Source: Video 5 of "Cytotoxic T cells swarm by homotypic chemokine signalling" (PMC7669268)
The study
The authors embed primary mouse cytotoxic T lymphocytes (CTLs) in 3D collagen next to a dense mass of tumour cells in collagen (a tumouroid), film them live, and study how CTL populations move around tumour targets.

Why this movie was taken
It illustrates the assay used to track individual CTLs at higher spatial and temporal resolution. The CTLs (green) are OT1 cells, whose T cell receptor recognises the SIINFEKL peptide. They lie in collagen beside a tumouroid with a straight edge, out of view to the left. The tumouroid is cognate (EL4 lymphoma cells carrying the peptide) and also contains embedded tumour-reactive CTLs. It is a single panel: a 3D confocal view in a gridded box. Per the methods, stacks were about 65 µm thick with 1.6 µm steps, taken every 20 s for 1 h. Thin lines are cell tracks, coloured by time (colour bar and h:min:s clock at lower right). Scale bar 50 µm. Whether the green is a GFP or a dye is not stated for this movie.

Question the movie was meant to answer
How do individual CTLs near such a tumouroid move over one hour, in speed, path and direction?

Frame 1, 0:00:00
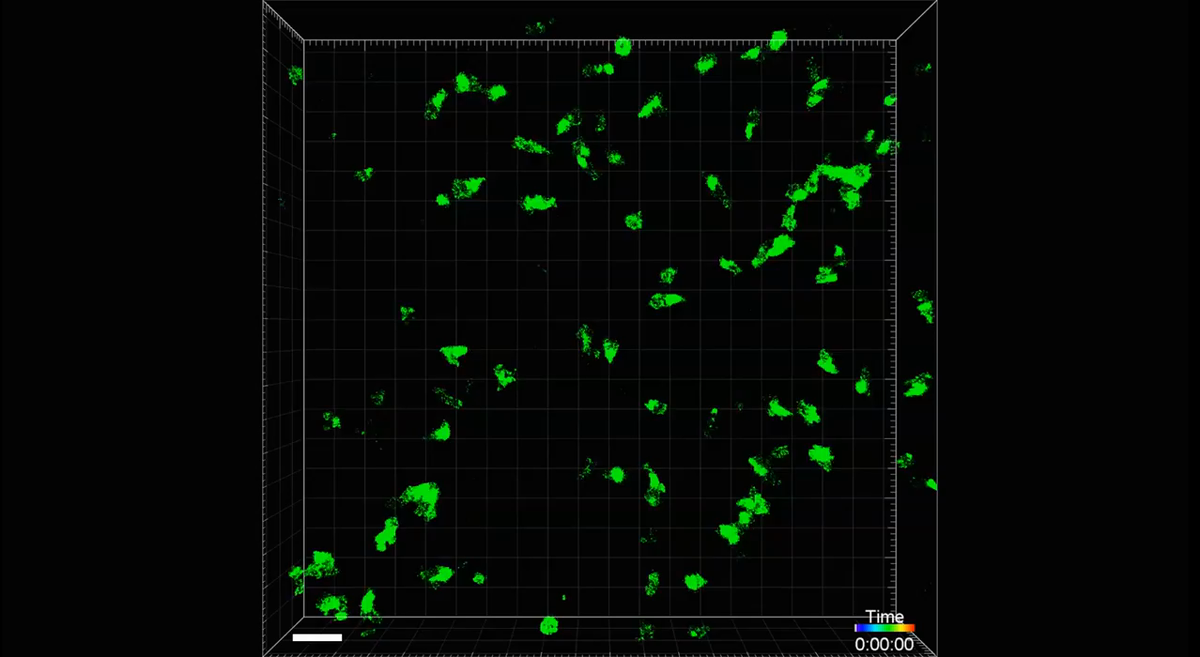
Primary OT1 killer T cells sit in a collagen mesh beside an EL4 tumouroid that lies out of view. Their receptor recognises SIINFEKL only when it is presented on MHC class I by a cell they touch, so CTLs at a distance must first migrate to their targets. In 3D collagen, T cells typically crawl in an amoeboid way: actin pushes the front, myosin squeezes the rear, and the cell slips through pores with little matrix digestion. CTLs already inside the tumouroid can engage targets and, from other work, release chemokines such as CCL3 and CCL4 that attract more T cells. The movie asks whether the outside CTLs move randomly or with a directional bias, and how fast.

At time zero the CTLs are dispersed through the gel, with no tracks yet. Many are elongated, often with a dense body and a fainter, speckled extension, which suggests they are already polarised and motile; others are rounder and may be pausing, or seen end-on. A still cannot show which end leads. Some CTLs form chains and clumps, including a long chain in the close-up. These could reflect adhesion between activated T cells or a shared path through the collagen, or just overlap in depth.

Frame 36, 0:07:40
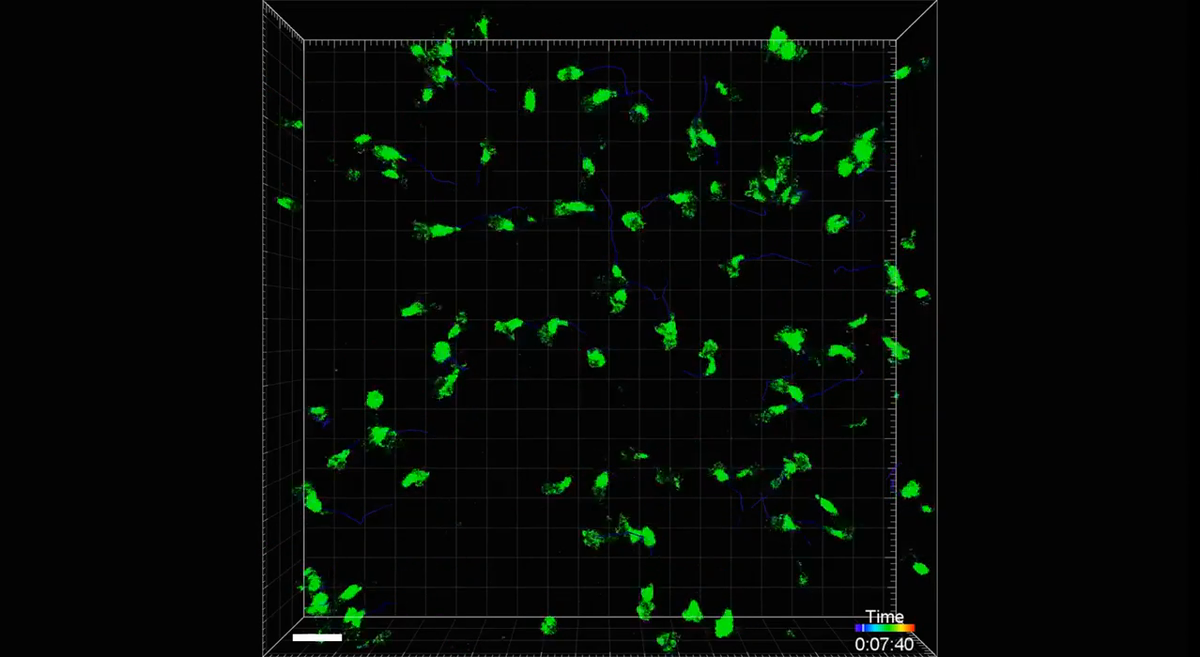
The CTLs outside the tumouroid are migrating actively, and most have relocated within eight minutes. Among the tracked cells, two fairly straight runs cover about 45-75 µm in 4-5 minutes, or 10-15 µm/min. Fast repositioning like this fits amoeboid crawling through existing pores better than slow matrix digestion. In several runners the faint, speckled end leads while the dense end tapers back into the track, so the extension is probably a thin, actin-driven front pulling ahead of the cell body.

Motility varies, and it can stop: on the tumouroid side, one CTL crawls about 60 µm toward the tumouroid in under seven minutes, then halts and becomes compact just below a round CTL that never moved. What stopped it cannot be seen. Several long runs head toward the tumouroid side, but others go sideways or away, so a directional bias is only suggested.

The long chain breaks up within about 80 s, and a touching pair separates onto diverging tracks, so these contacts are mostly transient. One dense clump persists, and another forms nearby as cells converge, through adhesion, crowding or overlap in depth.

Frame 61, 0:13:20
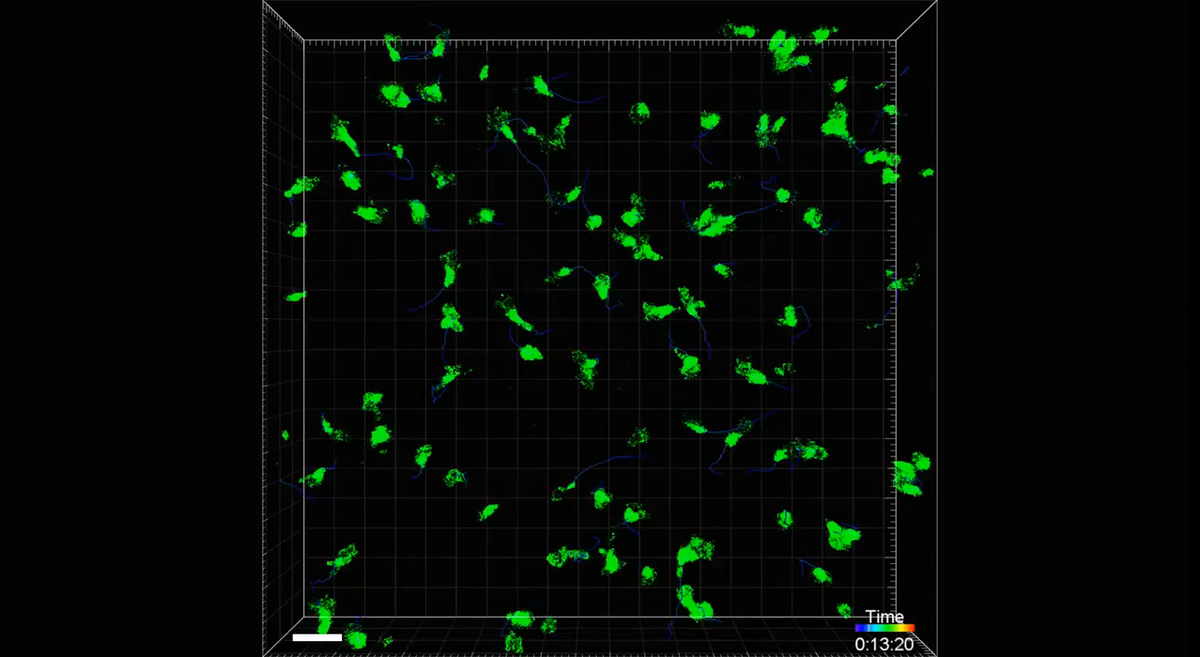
The CTLs keep crawling fast, but the contacts between them keep turning over. One cell near the upper middle of the field covers roughly 100 µm, about 18 µm/min, with its speckled front leading, which supports the pulling-front reading. The dense clump that had persisted splits from about 11 minutes into two masses moving apart, and the neighbouring loose cluster disperses within two minutes. Meanwhile other cells converge into a new cluster nearby. This weakens stable adhesion as the main cause of clumping; meetings on shared paths, with brief or weak adhesion, fit better.

At the lower edge, a CTL appears to pull out of a clump trailing a thin tail, probably a uropod still adhering while the front advances.

Two central cells meet and then separate in different directions, and another makes a hairpin turn. The CTL that halted on the tumouroid side and the round cell above it both stay put. Individual runs go both toward and away from the tumouroid, but across all separable cells the one-minute steps faster than 8 µm/min point toward it more than twice as often as away (81 against 35). So a modest lean is present, at a net 1.5 µm/min; its cause is not shown.

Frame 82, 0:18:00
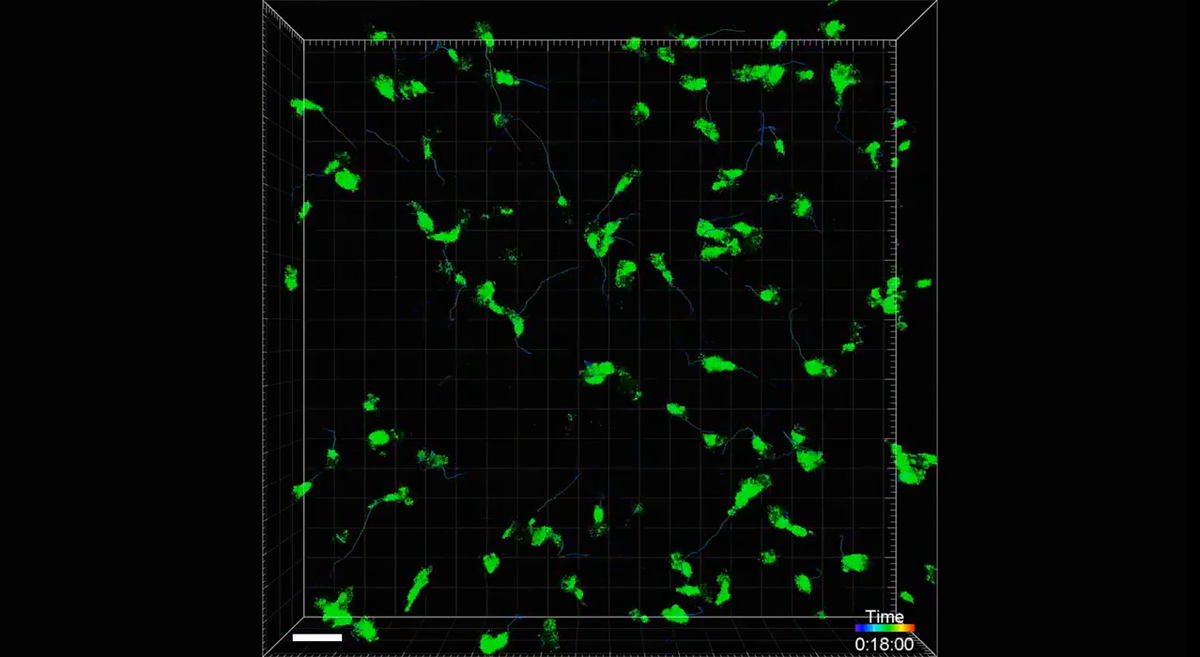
The CTLs continue fast amoeboid crawling, and a retracting rear is now clearer. Near the lower edge, the bulky CTL (possibly two moving together) keeps pulling away from its former clump, its broad speckled end leading and its rear stretched into a strand. The strand comes free by about 14:40, a second CTL then leaves the same clump behind it, and the bulky body travels roughly 80 µm over the interval, about 17 µm/min. This supports a uropod that adheres briefly before, probably, myosin contraction retracts it.

Another clump farther right draws out into a chain at about 15 minutes. Its elongated CTL breaks away toward a neighbour, leaving a compact mass behind. Elsewhere, tracks converge on new groups in and left of the centre, while the cluster right of centre persists, so contact lifetimes vary.

The fastest obvious runner covers about 95 µm parallel to the tumouroid edge; other long runs lead toward or away from it. The round, stationary CTL stays put. Thus motility is high, but attraction toward the tumouroid remains unproven.

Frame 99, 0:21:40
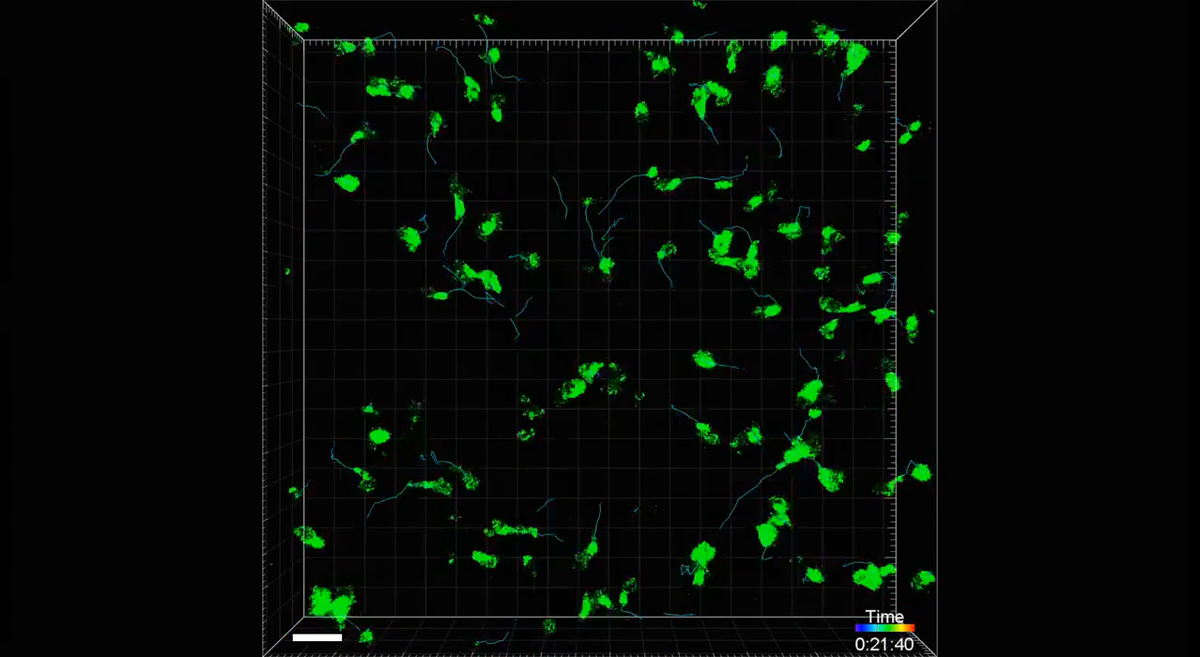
The CTLs keep migrating quickly, and one sharp turn shows a polarised cell reversing. Near the middle right, a cell that had been heading toward the tumouroid turns and moves back close to its earlier path, speckled end now leading. It probably disassembled its old front and rebuilt one on the opposite side.

By contrast, the bulky CTL holds its heading, covering about 65 µm (17 µm/min) with its narrowed rear following. It reaches a spot that two neighbours leave on diverging tracks. The crossing fits shared openings in the collagen, though chance overlap in depth is possible.

The right-edge clump loosens from about 20 minutes into separate CTLs, while the cluster right of centre persists and rearranges. Some tracks now lack a visible cell, probably because those CTLs left the imaged depth.

Several CTLs on the side nearest the tumouroid run away from it, which weakens simple uniform attraction over this interval.

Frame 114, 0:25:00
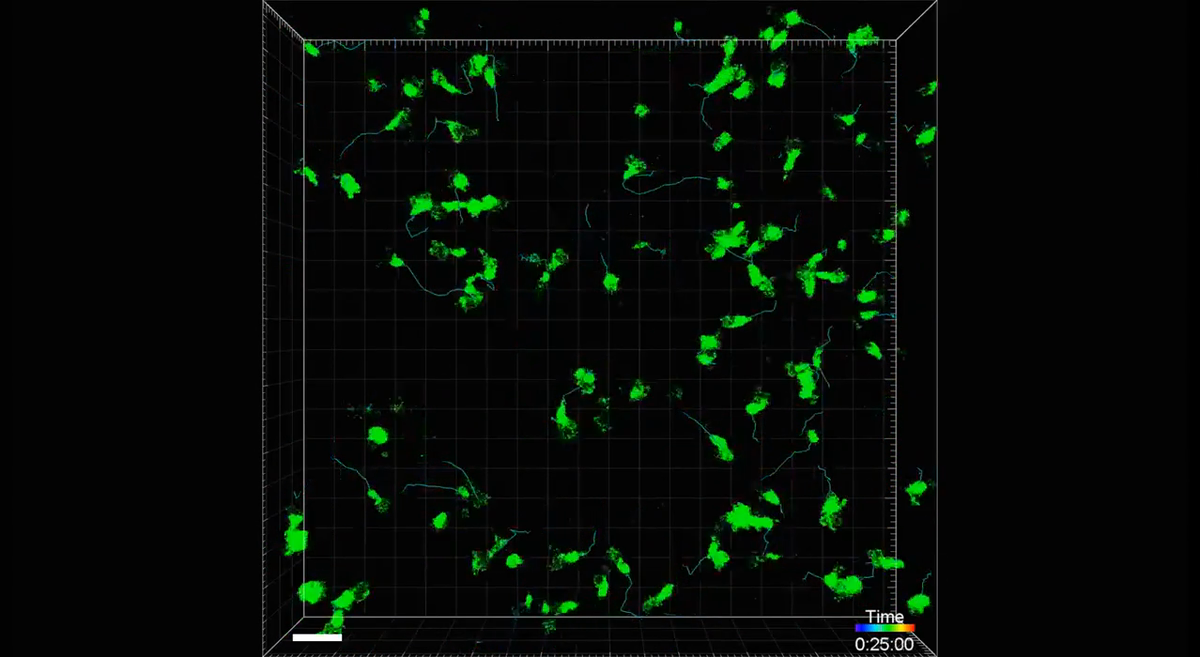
The CTLs keep migrating and exchanging neighbours, but the bulky CTL's long directed run has ended. It advances only about 25 µm (roughly 7 µm/min, against 17 before), and its visible body shrinks to a small, compact cell. Part of it probably moved out of the imaged depth, or a companion separated, which would fit the earlier suspicion of two cells travelling together.

Contacts form as fast as they dissolve. In the upper left, separate CTLs converge into a chain about 90 µm long, while the lower-left clump splits. The cluster right of centre also loosens, with an elongated cell standing apart below it. At the lower edge, the mass beside a coiled track resolves into two cells moving apart, so that apparent pause partly hid overlapping cells.

The stationary CTL stays put, but the immobile round cell above it, ragged and shrinking since about 16 minutes, is now only a few specks; it may have died or sunk out of the imaged depth.

One CTL curves toward the tumouroid at about 17 µm/min while another runs away at roughly 12, its speckled front leading. Fast steps toward the tumouroid outnumber those away about two to one (33 against 17), but too few to be sure of a lean in this interval alone.

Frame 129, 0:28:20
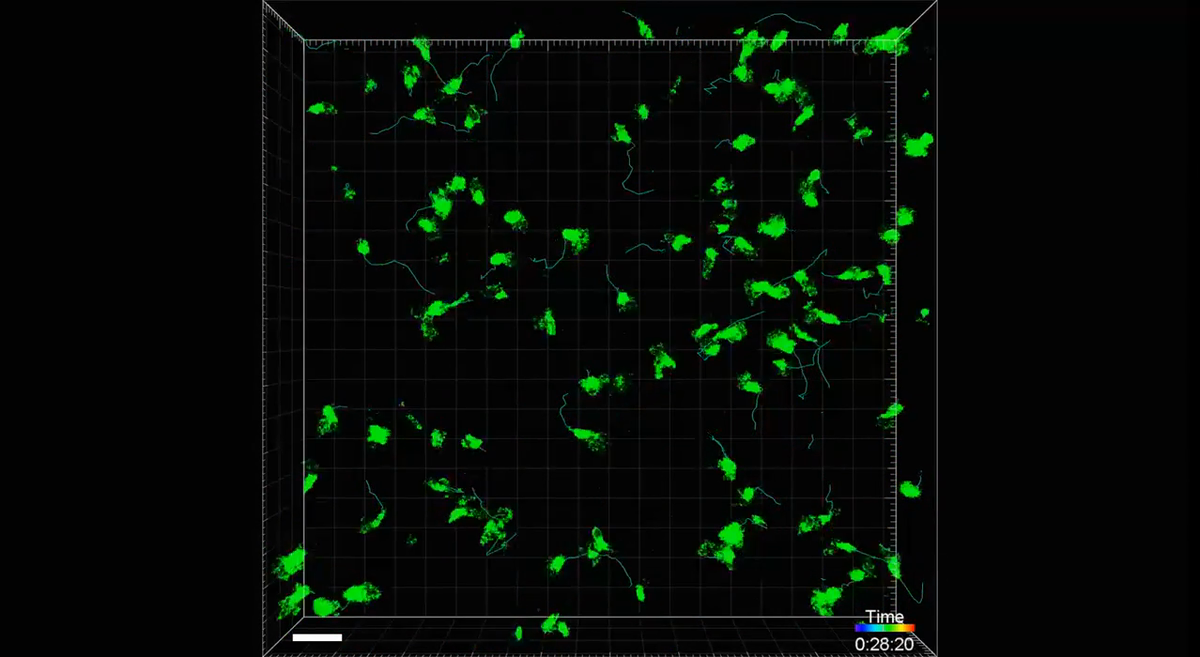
The CTLs keep crawling, and even their longer-lived groupings prove reversible. The 90 µm chain in the upper left separates within about a minute, and the persistent cluster right of centre finally scatters into single cells, which argues against lasting adhesion there. Just below it, other CTLs meet, and a runner heading toward the tumouroid reaches a neighbouring pair and largely stalls. That could be brief contact or crowding at a collagen pore.

Below these groups, one CTL appears to test another direction. It sends a speckled extension sideways, toward the tumouroid, by 26 minutes, withdraws it by about 27, then continues roughly along its old heading. Competing actin-rich fronts would probably explain this, with the losing one collapsing.

The small compact CTL, probably the former bulky runner, dwindles and vanishes by 26:40 without visible fragments, so leaving the imaged depth is likelier than death. The round CTL stays put. Other runs go toward, away from and along the tumouroid; over all separable cells, fast steps toward it again outnumber those away (39 against 21), a lean close to what chance could give in so short a time.

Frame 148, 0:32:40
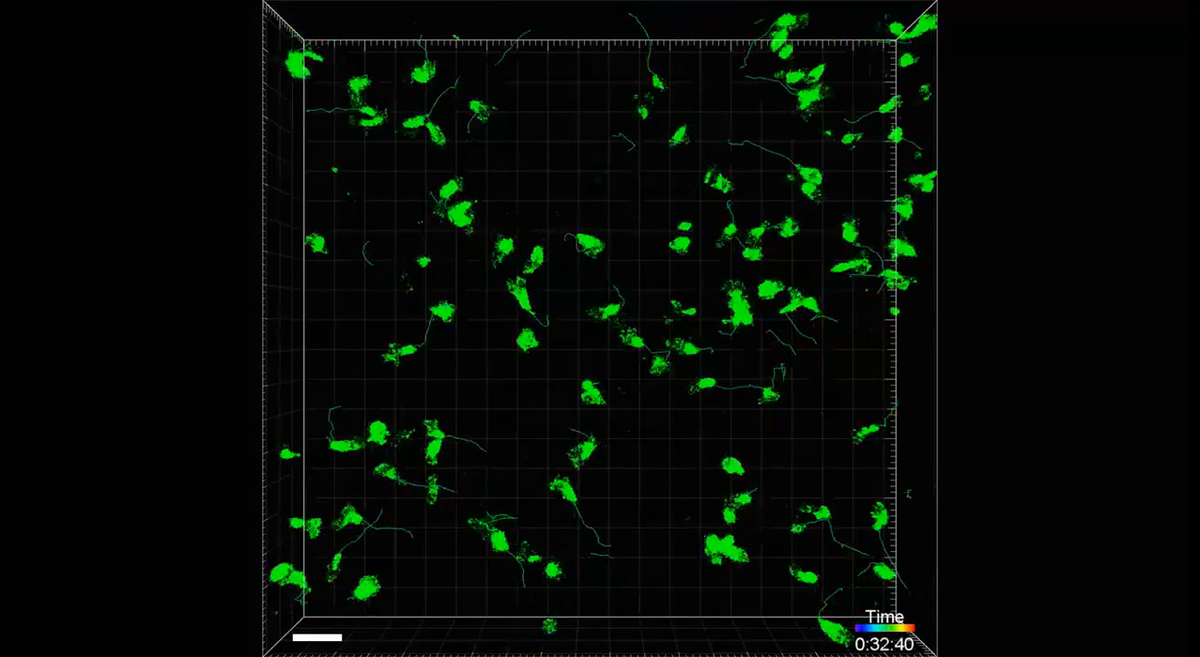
The CTLs continue rapid migration while forming new, short-range gatherings. Right of centre, where the old cluster had scattered, several CTLs converge into a tall, dense mass from about 30 minutes, and it still holds at 32:40. This is one of the most crowded parts of the field, so chance meetings may be enough; shared collagen openings, weak adhesion or local cues could also contribute.

Above it, a CTL runs about 70 µm away from the tumouroid (roughly 17 µm/min) until it meets a slower neighbour around 32 minutes. They remain together, too briefly to tell contact-induced stopping from crowding or overlap in depth.

At lower centre, another CTL covers a similar distance obliquely toward the tumouroid, speckled front leading. Two lower-left CTLs also head that way at roughly 12-17 µm/min, one brightening early, probably as it enters the imaged depth, while an upper-left cell moves away. Over all separable cells, fast steps favour the tumouroid side modestly (47 against 32), which shows a lean but not what causes it.

The round CTL stays put even as a neighbour curves in beside it.

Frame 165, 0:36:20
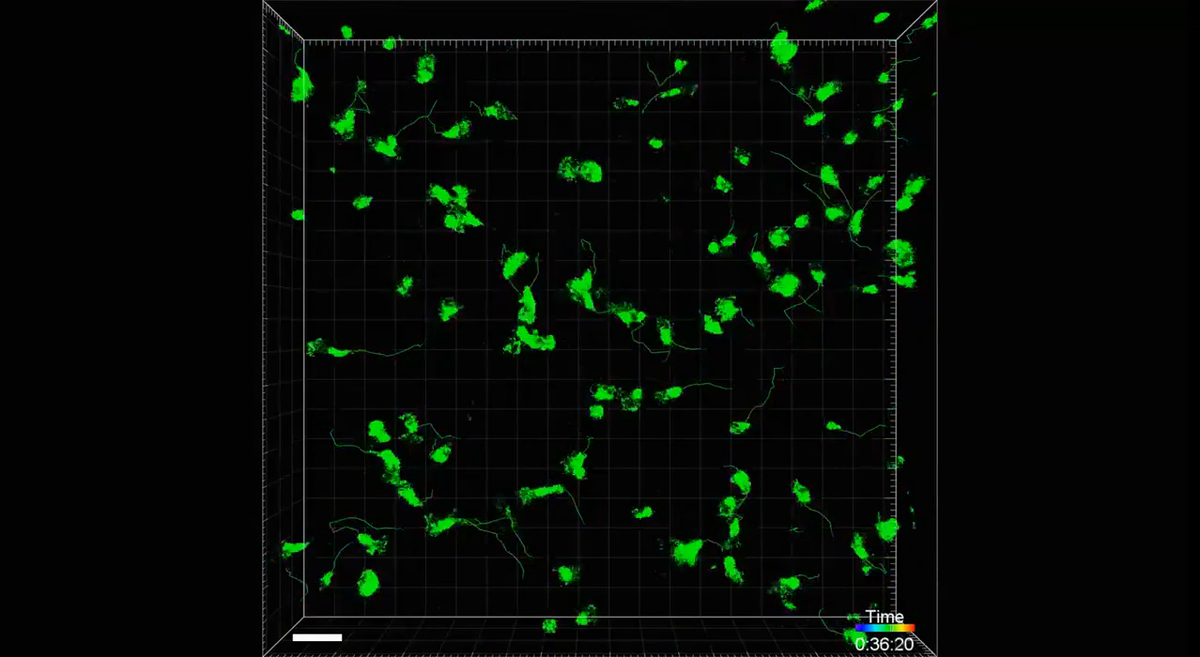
The CTLs keep migrating fast, and two neighbours that start one behind the other part ways. In the lower left-centre, a CTL turns toward the tumouroid and covers about 58 µm (16 µm/min). The CTL behind it does not follow: it heads along the tumouroid edge instead, thinning and dimming from about 35:40, probably as it shifts in depth. Being close together therefore does not commit CTLs to one route, although the collagen openings may branch here.

Above them, another CTL runs about 74 µm toward the tumouroid at 20 µm/min, speckled front leading, while a left-side cell moves away at roughly 13 and joins a chain.

The tall mass right of centre proves transient too, loosening by 34:00 and leaving two neighbouring cells there.

At lower centre, the earlier runner slows, touches a neighbour around 34:40, then appears stretched to about 45 µm toward the tumouroid. This could be one cell building a new front or two cells lying end to end; its slowing began before contact, so the touch need not have caused the change. Individual headings conflict, but fast steps toward the tumouroid are twice as frequent as those away (46 against 21), a clear lean for the interval.

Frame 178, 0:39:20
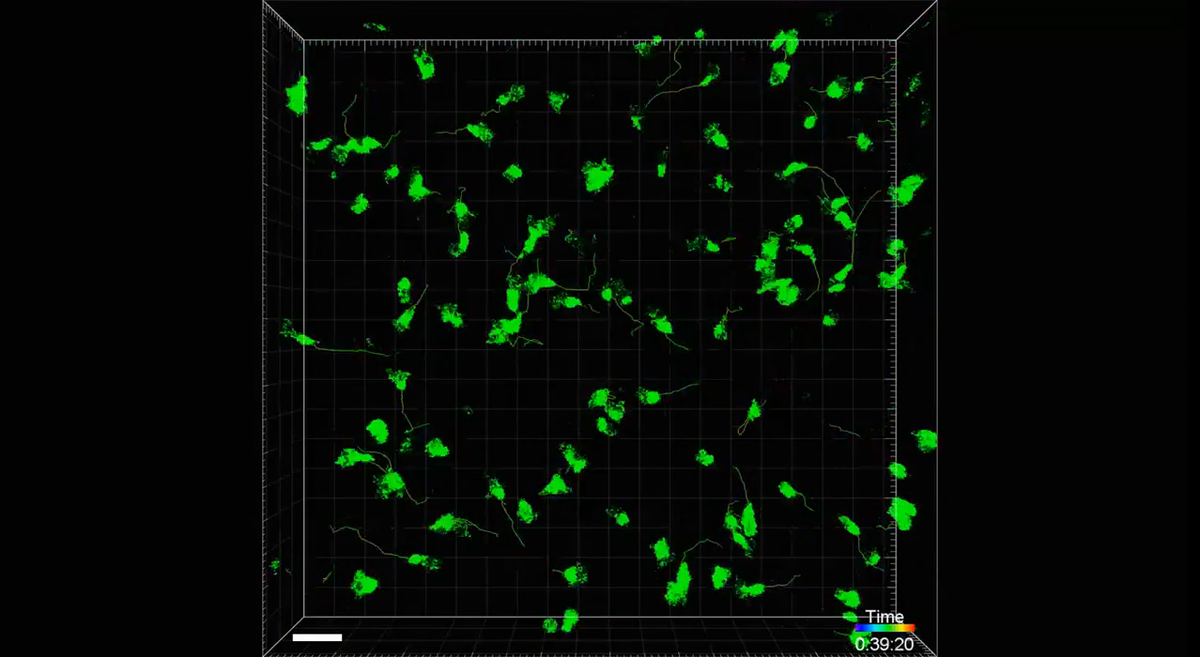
The CTLs keep migrating fast, while separations show that some apparent single cells were probably pairs. At lower centre, the 45 µm elongated body gives up a dense body at its leading end. The remaining strand then contracts into a compact cell near its former rear, so that length was probably two touching or overlapping CTLs. The bulky mass farther right likewise separates into two cells.

Right of lower centre, another CTL turns tightly and retraces about 25 µm, leaving a loop in its track; with no neighbour near it, front and rear probably swapped spontaneously. Near the centre, a CTL swings toward the tumouroid, covers about 45 µm (15 µm/min) and joins a column of cells. In the lower left, one runs away from it at about 17 µm/min.

The upper-left cluster disperses while CTLs right of centre gather again into a dense mass, in an area crowded enough for chance meetings. Such runs away are now the exception: fast steps point toward the tumouroid about four times as often as away (34 against 8), a net movement near 2 µm/min, so the population leans clearly that way.

